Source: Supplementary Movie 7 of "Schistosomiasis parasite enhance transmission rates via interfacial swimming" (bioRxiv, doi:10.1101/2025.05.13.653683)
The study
The authors film free-swimming larvae (cercariae) of the parasite Schistosoma, shed by infected freshwater snails, in the laboratory and in field-like conditions, and build physical models of how they move in water.

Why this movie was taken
It gives a close, high-resolution side view of a single cercaria at the air-water interface. The laboratory cercariae are Schistosoma mansoni from Biomphalaria glabrata snails, in artificial pond water; the exact sample for this clip is not stated. A cercaria has a head and a tail, with a body length of about 0.5 mm. There is no fluorescent marker; the images are greyscale. The small bright specks in the water are not identified. The movie opens with a title card, followed by a single panel. Printed labels: playback speed 0.08x (slowed down) and scale bar 0.5 mm. There is no clock; cameras in the study recorded at up to 300 frames per second.

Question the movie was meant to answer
How does the cercaria move its body and tail near the water surface, and how are they positioned and oriented relative to it?

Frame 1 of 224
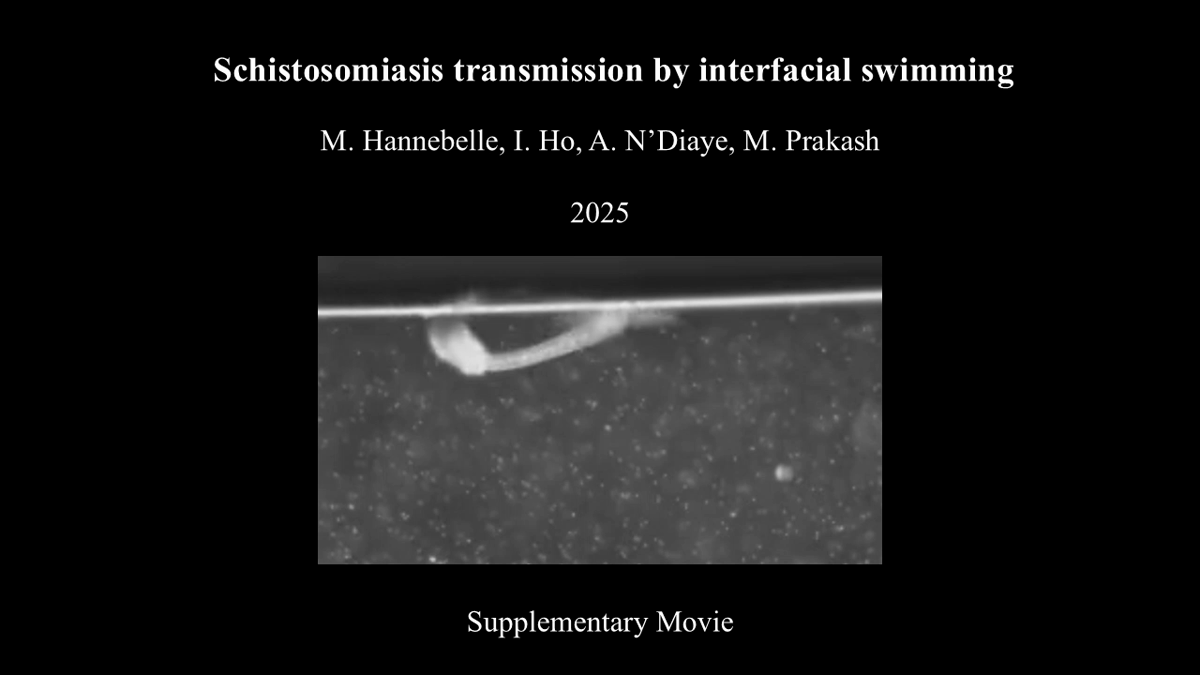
The larva is a schistosome cercaria, the short-lived, non-feeding stage that leaves the snail to find mammalian skin. Its thick head carries the suckers and penetration glands and becomes the parasite, while the muscular tail, which ends in two furcae, provides propulsion and is shed at skin entry. Work on S. mansoni shows cercariae living on stored glycogen, swimming tail-first in bursts by bending the tail from side to side, and sinking between bursts because they are denser than water. Holding on to the surface could therefore save fuel and keep the larva where hosts wade, and the movie asks how head and tail are arranged and moved there.

In this title-card still, the cercaria is slung beneath the air-water interface as a shallow V. The head slopes up so that its front end meets the surface, the head-tail junction is the deepest point, and the slender tail rises to meet the surface again near its far end, where a faint extension is probably the furcae. Contact at both ends suggests that surface tension, perhaps helped by sucker adhesion, supports the animal, although touching alone does not prove attachment. One still cannot show whether the tail is beating or resting, or which way the larva travels.

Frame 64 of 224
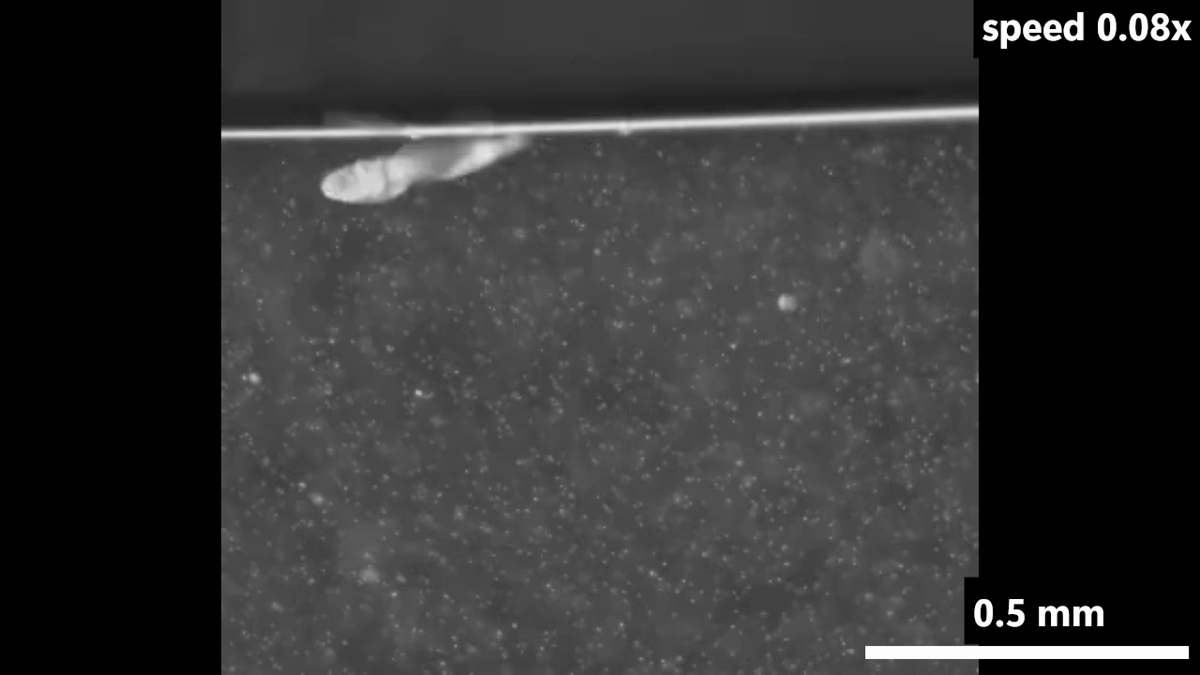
The cercaria can let its head hang free while the tail stays at the interface. Here the thick head lies fully submerged as the deepest part, tilted gently downward, and the tail slopes up so that its far end meets the surface. Head contact is therefore not needed at every moment, which weakens my suggestion that sucker adhesion helps support the animal and makes the tail end, probably the furcae, the likelier holdfast.

The larva spans only about 0.3 mm in this view, and the tail base is smeared into a broad grey patch beneath the surface. The tail is probably bending toward or away from the viewer, or moving during the exposure, as expected if its muscles are driving a beat; body shortening is also possible. A beating tail would rock the head in reaction. Because the title still may come from any point in the clip, these two postures give neither the order of events nor a swimming direction.

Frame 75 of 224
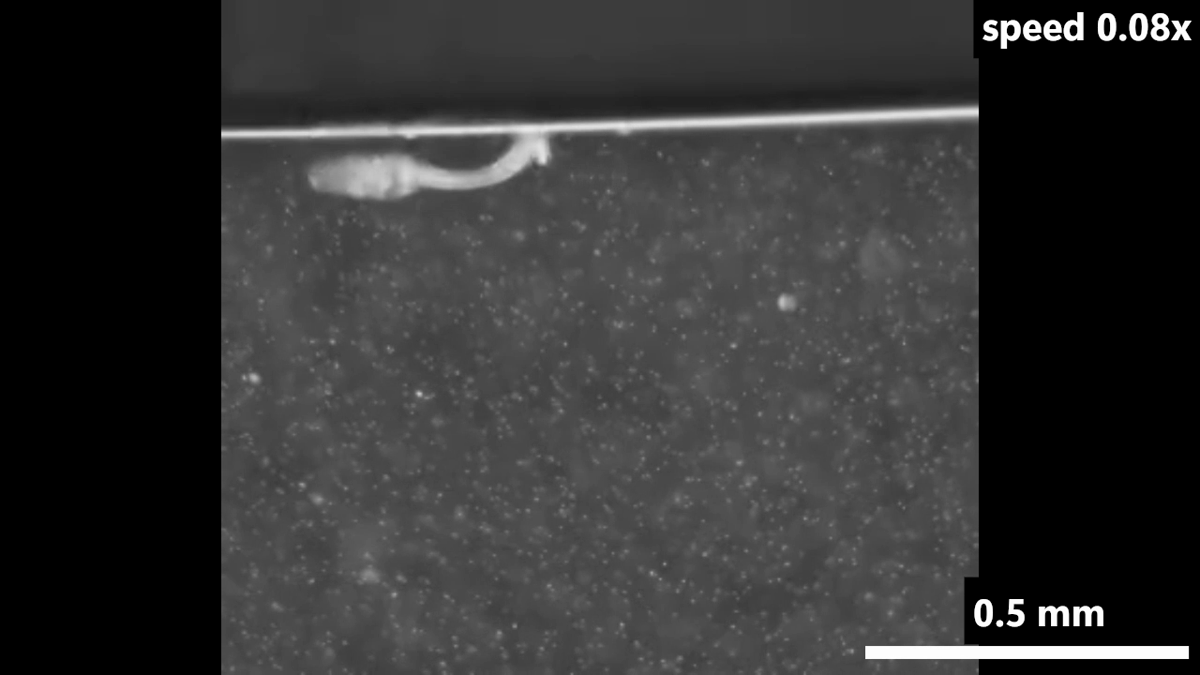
The cercaria is actively beating its tail while the head stays submerged. The tail first opens into a long, nearly straight shape, stretching the animal's span from about 0.3 to 0.45 mm, then curves so that its hollow side faces the surface, shortening the span again. This probably reflects contraction of longitudinal muscle along the surface-facing side; schistosome cercarial tails are known to carry longitudinal striated muscle (PMC2632657). If the camera took 300 images per second, the sequence takes roughly 30 ms, because every sixth frame only repeats the one before it.

The head swings from tilted down to nearly level, probably in reaction to the tail. It also looks short, then long, so turning relative to the viewer or body-wall contraction may contribute. The broad tail resolving into a slender one favours out-of-plane bending over my earlier idea of body shortening.

A forked tip, probably the furcae, now appears at the surface with one branch pointing down. The tip shifted back and forth along the interface, so it is no fixed anchor, and the larva made little net progress.

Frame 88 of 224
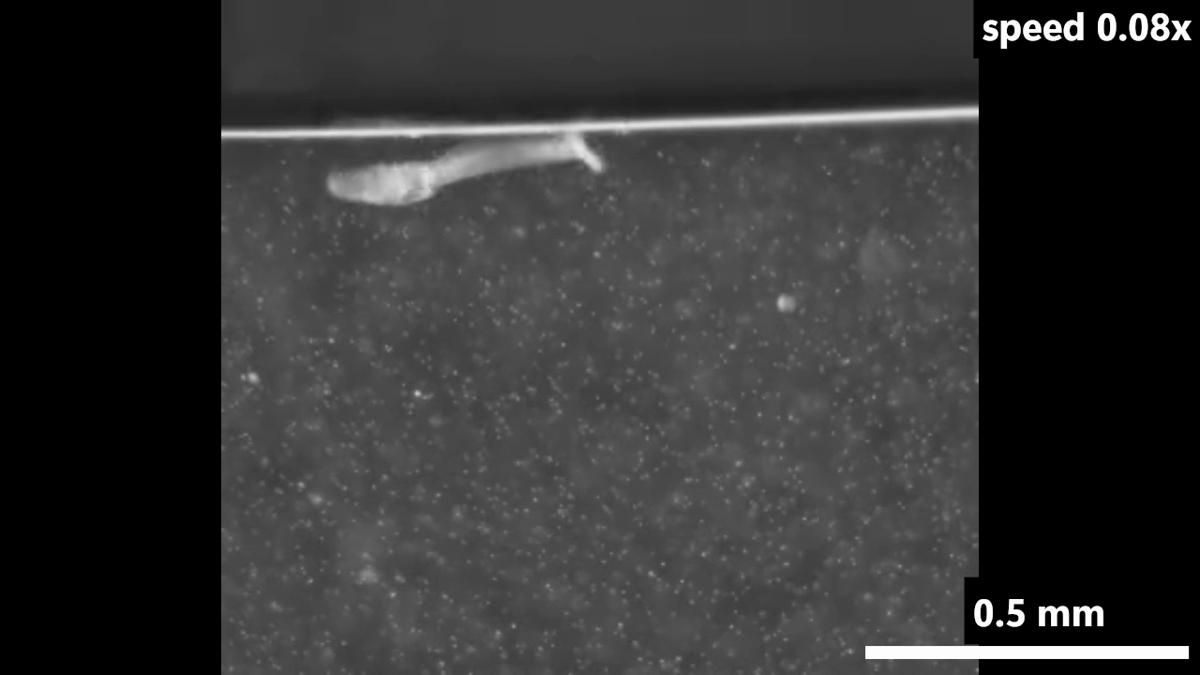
The cercaria completes the bend toward the surface, then recoils, consistent with tail muscles on opposite sides contracting in turn. The tail curls into a tight hook while the head's front end tips up, so head and tail fold together into a C and the head's front is drawn about 0.07 mm tailward. The tail then snaps almost straight within about 10 ms (assuming 300 images per second), faster than it curled, so elastic recoil may help. Finally it arches gently the other way as the head swings back to nearly level and its front slips back about 0.055 mm.

At the tightest curl the two furcae spread along the interface, one pointing headward and one away, supporting their identification. As the tail opens, a single taper leads it tailward and then turns down. The end of the tail stem stays near the interface throughout but slides along it.

The larva gains only about 0.03 mm tail-first at head and head-tail junction, barely separable from the rocking. The opening V resembles the title still, so that posture could be a passing phase of the beat and need not be a supported rest.

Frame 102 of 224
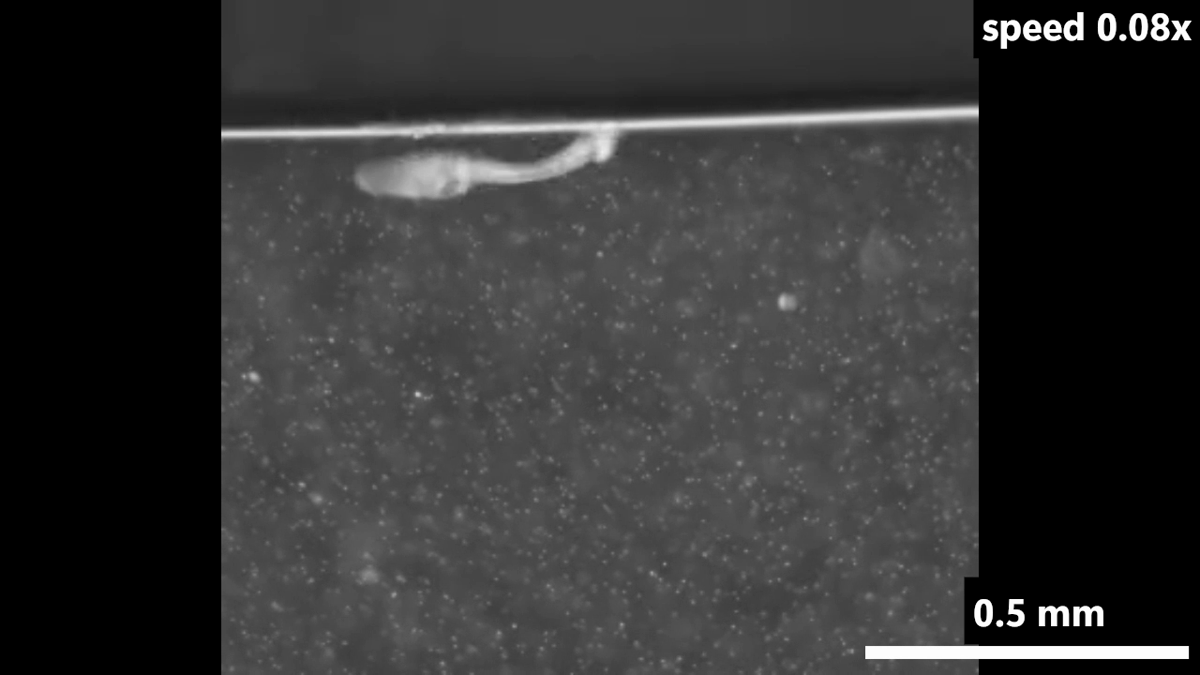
The cercaria completes the other half of its tail beat and begins the next, carrying itself tail-first beneath the interface. Its furcae first swing crosswise, making a clear T with the stem, close to the posture reported for swimming S. mansoni. The tail end then hardly moves along the interface while the head is hauled about 0.08 mm tailward. Meanwhile the lower arm of the T swings headward and gives way to a sharp segment overlying a dim, broad stem, so the tail probably bends toward or away from the viewer. The stem then opens long and curves again with its hollow side toward the surface.

That curve repeats one seen 28 frames earlier. Because every sixth frame is a repeat, this is 24 distinct images, or about 12.5 beats per second (assuming 300 per second), probably driven by alternating contraction of opposing longitudinal muscles.

The furcae draw into a thin taper leading the tail as it extends, then turn down again. They may present different drag in each phase, although active and passive bending cannot be separated here.

The head's front loses about 0.06 mm again as the tail extends, but the head-tail junction ends about 0.05 mm tailward, making net progress clearer. The head shortens to barely 0.1 mm in view and re-lengthens; turning out of the viewing plane probably explains much of this, though body-wall contraction could contribute.

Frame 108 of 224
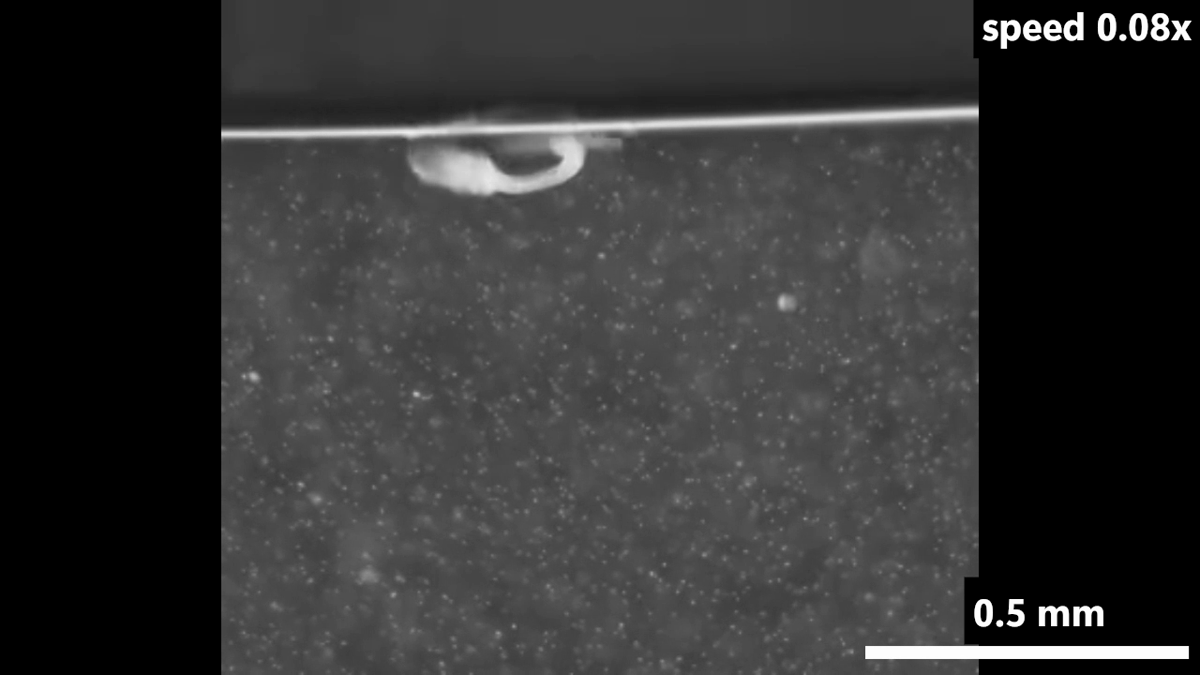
The cercaria makes another bending stroke toward the surface, and this one mainly draws the head up to the tail. Over about 17 ms (assuming 300 images per second), the tail tightens from a shallow curve into a hook, probably as longitudinal muscle on its surface-facing side shortens. The head's front end advances roughly 0.08 mm tailward and tips up almost to the interface, while the end of the tail stem slips about half as far headward. The hook changes little over the last two frames, though the head still creeps forward, so the stroke is nearing its limit.

As the stem curls, the furcae swing from folded down to spread beneath the interface, one pointing away from the head and a blurred one, probably its partner, pointing headward. Spread like this, they may resist being dragged headward, making the tail end a slipping anchor. Some of the head's advance should reverse when the tail reopens. The head shortens by about a quarter in view, more than its modest tilt explains.

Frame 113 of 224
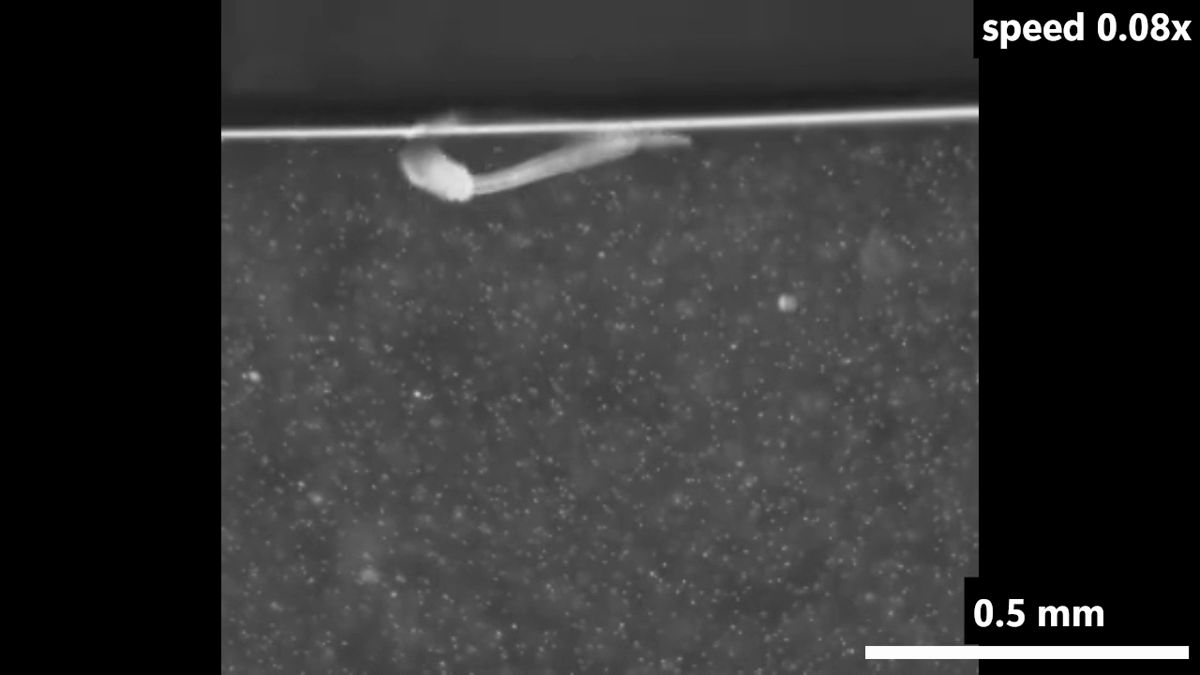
The cercaria now reopens its tail and pushes the tail end forward, while recoil starts to push the head back. After holding the hook briefly, the tail unbends almost straight within about 10 ms (assuming 300 images per second), probably through relaxation on its surface-facing side plus elastic recoil or contraction of opposing muscle. The furcal tip slides about 0.1 mm tailward along the interface. The head's front first creeps 0.01 mm further, touching or nearly touching the surface, and then begins to retreat, about 0.02 mm so far. Head and tail thus advance in alternation, a clearer tail-first step, although how much the head will give back is not yet settled.

The headward furca fades from view as a single taper lines up with the stem, probably because the furcae fold together. This fits the slipping-anchor idea: spread furcae resist backward slip, folded ones let the tail slide.

The head-tail junction shifts back about 0.035 mm as the head steepens, forming a V much like the title still, which supports that posture being a phase of the beat.

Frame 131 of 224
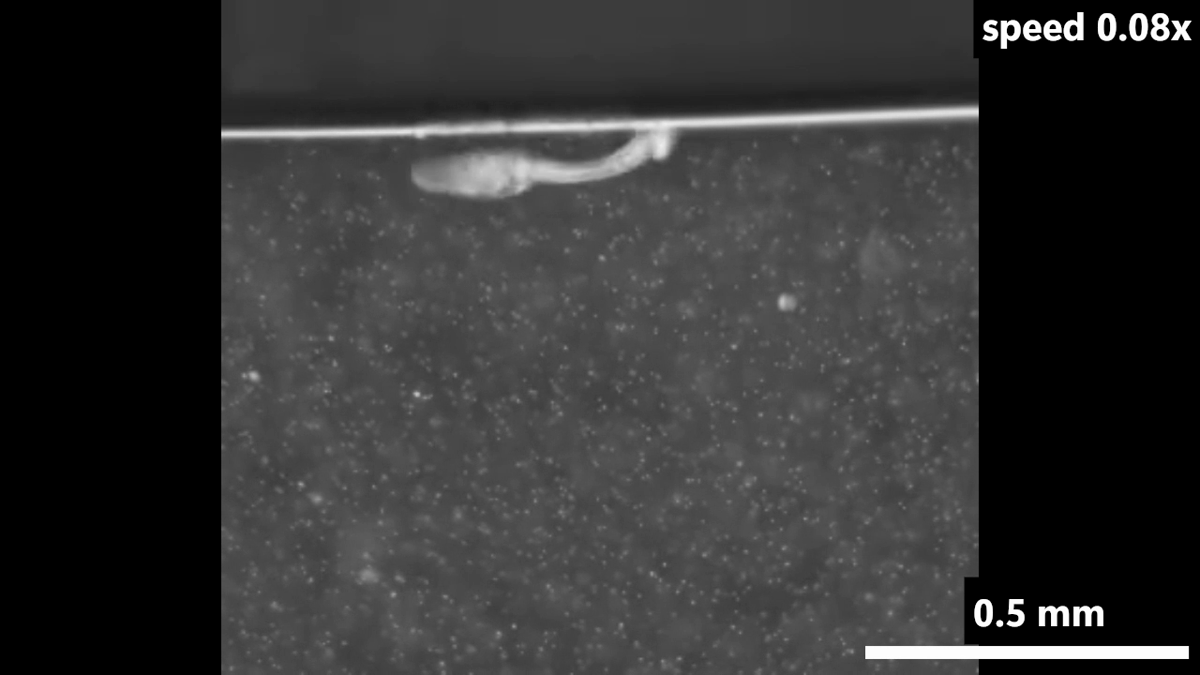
The cercaria carries its tail through the opposite half-stroke and begins another bend toward the surface, still moving tail-first. First the head drops from the interface and lengthens in view, and its front slips back a further 0.035 mm. The tail end draws about 0.07-0.08 mm headward as the furcae swing crosswise into a T. Once they are crosswise the tail end nearly stops and the head is hauled forward, its front gaining about 0.09 mm from its rearmost point. The tail re-extends as a narrow taper and the front loses more than half of that gain, then the tail hollows toward the surface again as the furcae spread and one points down. Both half-strokes thus seem to haul the head forward.

The current shape matches the one about 29 frames earlier, or 24 distinct images, supporting a rhythm near 12.5 beats per second (assuming 300 per second). The junction ends roughly 0.09 mm tailward, but at a different beat phase, so this is not all net travel.

The broad, dim tail probably bends partly toward or away from the viewer. Transverse ridges show on the head while it is still nearly full length and are faint when it looks shortest, so they give no good evidence that its body wall contracts; turning can explain the shortening.

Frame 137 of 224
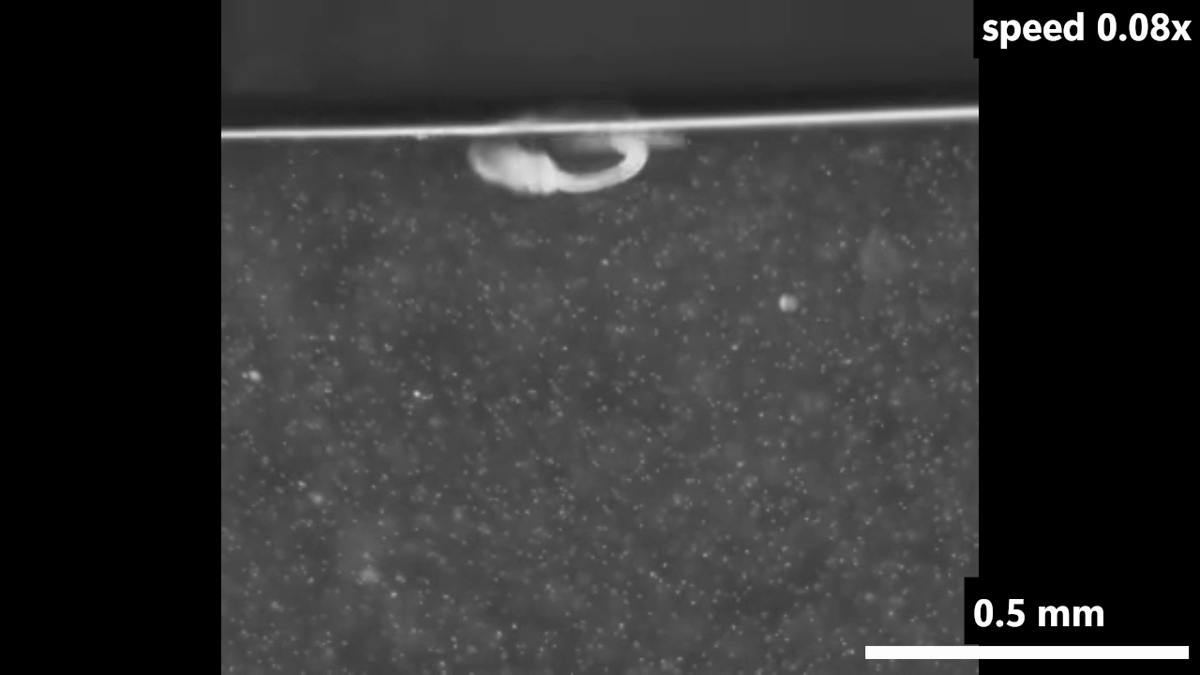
The cercaria tightens its tail into another hook and draws its head up behind it. The head's front advances about 0.09 mm tailward in roughly 17 ms (assuming 300 images per second). Bending concentrates in the far part of the tail, probably through shortening of longitudinal muscle on the surface-facing side.

The furcae swing from hanging down to lying almost along the interface, one pointing away from the head and a blurred streak, probably its partner, pointing headward. The tailward furca's tip and the hook's outer edge barely move through the later part of the stroke while the head closes in. This supports the anchor idea, although the hook's edge is not a fixed point on the body.

Late on, the head-tail junction stalls while the head's front still advances, tilting up but staying submerged. The head's visible length falls about 25%, more than that tilt explains, so body-wall contraction or out-of-plane turning probably adds to the advance. The posture recurs about 29 frames after the last hook, consistent with a regular beat.

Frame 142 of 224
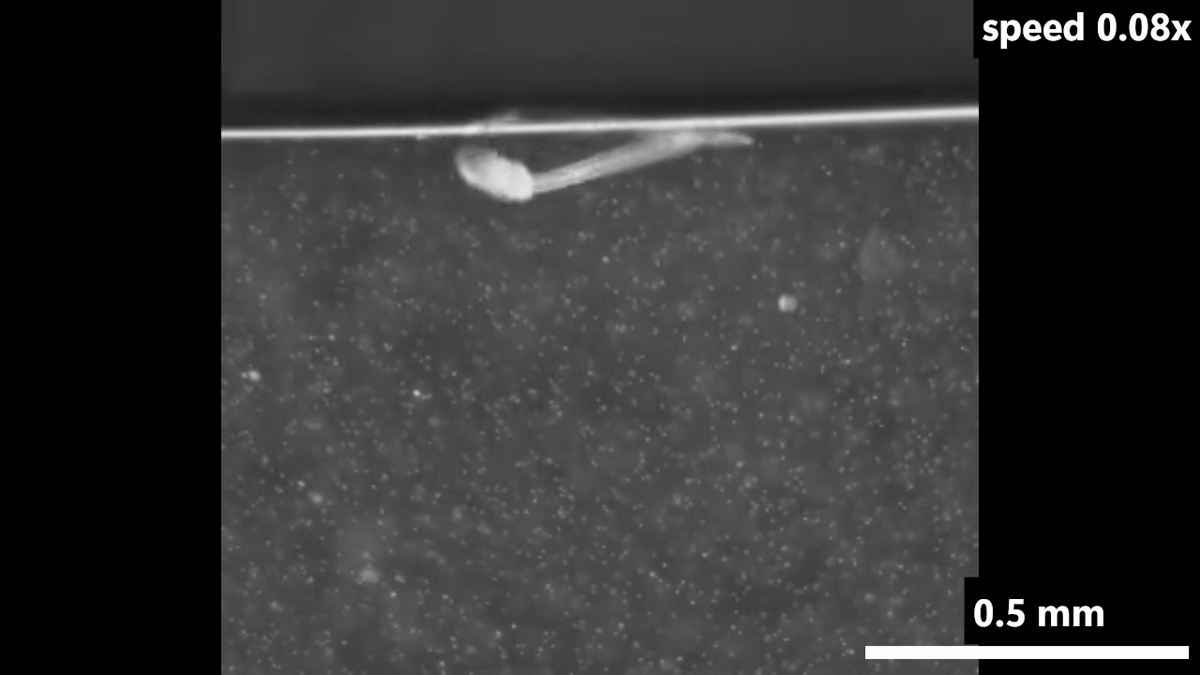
The cercaria releases its hook and extends its tail forward again, completing another tail-first step. Over about 13 ms (assuming 300 images per second), the stem unbends almost straight, probably by relaxation on its surface-facing side plus elastic recoil or opposing muscle. The furcal tip slides roughly 0.1 mm tailward, while the head's front gains 0.01 mm and then loses about 0.03 mm.

The head absorbs the recoil in two stages. First its front stays nearly in place while the head-tail junction is pushed back and down by about 0.035 mm, steepening the head; then the front slips back as the head flattens and lengthens in view.

The tailward furca moves from the outset, yet its headward partner stays spread until the slide is about half done, and only then fades from view. Folding therefore cannot be what starts the slide, as I implied earlier, though it may ease its later part. This posture recurs about 29 frames after the last recoil. The head's front comes up against the interface early in the slide and is just below it by the end, so any contact is brief.

